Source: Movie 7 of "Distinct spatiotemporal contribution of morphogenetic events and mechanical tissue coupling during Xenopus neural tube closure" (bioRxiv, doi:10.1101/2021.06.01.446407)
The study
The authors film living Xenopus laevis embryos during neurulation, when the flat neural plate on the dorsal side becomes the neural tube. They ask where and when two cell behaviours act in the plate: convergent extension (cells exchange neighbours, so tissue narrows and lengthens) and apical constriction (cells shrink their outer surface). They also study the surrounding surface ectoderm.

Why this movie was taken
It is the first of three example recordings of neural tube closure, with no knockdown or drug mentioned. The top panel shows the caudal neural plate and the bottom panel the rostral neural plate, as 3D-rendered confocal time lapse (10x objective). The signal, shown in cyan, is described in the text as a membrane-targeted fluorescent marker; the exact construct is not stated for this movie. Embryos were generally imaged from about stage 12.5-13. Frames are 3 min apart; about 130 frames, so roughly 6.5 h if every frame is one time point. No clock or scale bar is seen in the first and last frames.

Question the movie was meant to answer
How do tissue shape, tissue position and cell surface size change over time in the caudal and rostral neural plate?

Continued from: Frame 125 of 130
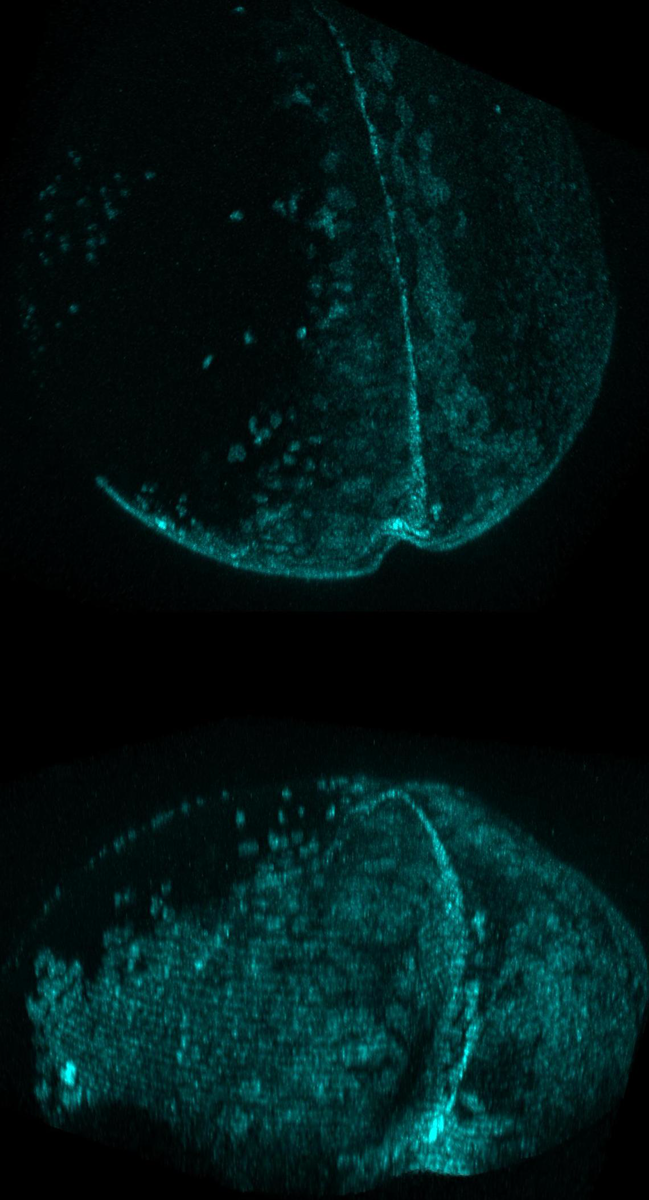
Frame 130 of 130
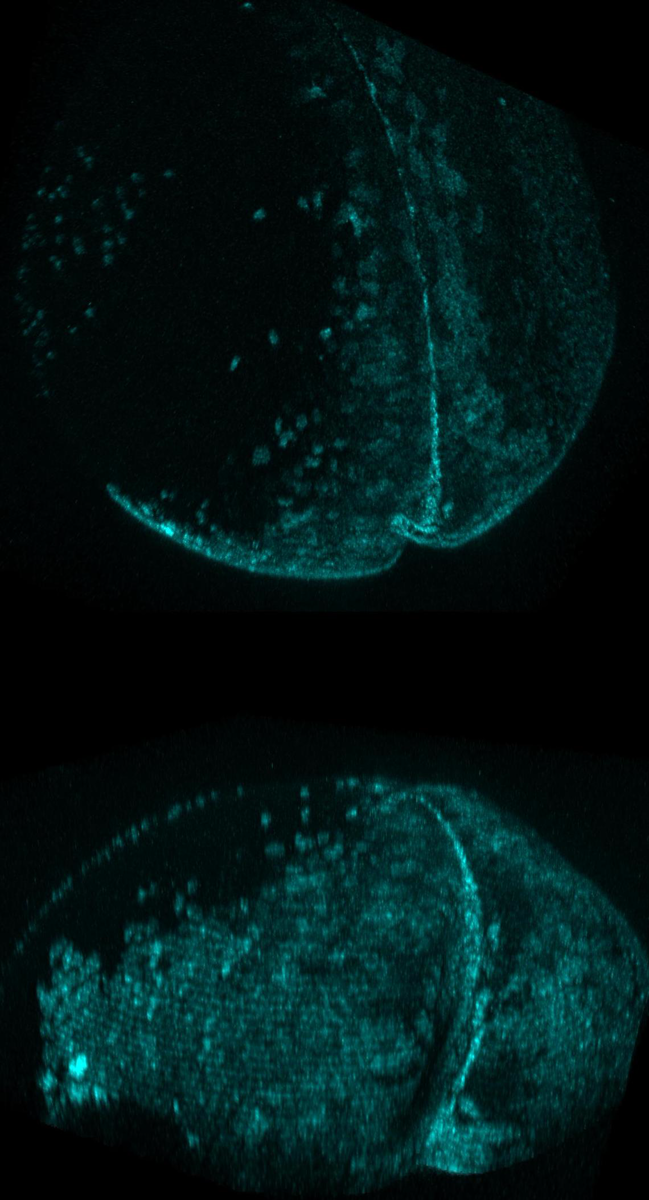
The left fold leans farther over the rostral trough, and the embryo is still rolling. Over these 15 minutes, in small steady steps, the isolated left ectoderm cells and the caudal seam shift the same way by similar amounts, so the epidermis gains little on the midline. Rostrally, the fold rim advances slightly more than the labelled right border, and the exposed band of plate thins. Some of that is the turning wall hiding plate, but the mouth of the frontal notch also tightens, with its left lip now steep or slightly overhanging, so real closure probably continues.

The seam's wider head end thins a little more, while a dark cleft persists farther rostrally. The recording therefore ends with the caudal folds probably apposed and the brain region unclosed. Overall, the caudal plate passed through two phases: long narrowing with lengthening, as convergent extension predicts, then rapid narrowing without lengthening while it closed, as apical constriction and infolding predict. The rostral plate first slid headward with little narrowing, then lost surface without lengthening while bending, which fits apical constriction there too. Both assignments rest on tissue deformation and finer caudal outlines; no neighbour exchange and no single apex was followed throughout.

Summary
Neurulation turns the flat plate into a tube by narrowing it, bending it and covering it with epidermis. From 0 to about 1 h 10 min (frames 1-25), the plate stayed flat; two brief whole-embryo shifts (frames 3-6 and 20-24) carried everything headward, and between them caudal tissue narrowed and lengthened while rostral tissue slid headward without narrowing. Caudal convergent extension continued to about 3 h 40 min (frame 75): plate tissue there ended less than half as wide and a third or more longer. From about 2 to 3 h (frames 41-58) the rostral plate began to narrow and lose visible surface. By about 4 h 30 min (frame 92) it formed a trough between raised folds, and from frame 75 the caudal strip also narrowed quickly without lengthening. By 5 h 24 min (frame 109) the caudal strip was nearly a line, and the left rostral plate border was probably rolling inward as larger ectoderm cells advanced behind it. At about 6 h 27 min (frame 130), the caudal folds were probably apposed and the rostral cleft was still open. Late embryo roll exaggerates left-sided movement.

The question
Largely for shape and position, partly for cell size. The caudal plate changes in two phases. First it converges and extends (frames 7-75), its cells staying roughly round, so they must rearrange. Then it loses over half its visible surface with little or no lengthening (frames 75-109), while flanking ectoderm keeps its area; outlines in the strip look finer by frame 92. That sequence fits convergent extension followed by apical constriction in the same tissue. The rostral plate moves headward at constant width (frames 1-41), then narrows without lengthening and bends (frames 41-125), which fits apical constriction without convergent extension. Surface ectoderm moves medially throughout, passively according to other work (PMC9868421). Rostral cell size is not answered: the fine texture there partly reflects optical section spacing, and plate turning out of view adds to area loss in both regions. Segmented, tracked cells on a flattened surface would be needed.

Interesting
First, closure accelerates in both regions together. The rostral gap falls by about 8%, 13%, 20%, just under 30% and then roughly 40% in successive intervals of about 50 minutes (frames 41-125), and caudal narrowing speeds up from frame 75 as lengthening stops. A shared onset of apical constriction would explain this, though infolding hides some plate. I am fairly sure of the acceleration. Deeper sections, with Shroom3 knockdown, would test the cause.

Second, the left rostral fold travels farther and leans over the right (frames 109-130). The folds may be mechanically unequal, but embryo roll and oblique viewing could explain this, so confidence is low. Imaging unconstrained embryos in several orientations would test it.

Third, scattered, separate labelled cells lie in the dim left ectoderm. Some are visible from about frame 25 and travel with the sheet; another group comes into view at the lateral edge from about frame 92. They could be deep cells, such as multiciliated cells or ionocytes, intercalating into the epidermis, as known in Xenopus. Mosaic labelling, or cells rotating into view, is equally possible. Confidence is low; cell-type markers with tracking in depth would decide.

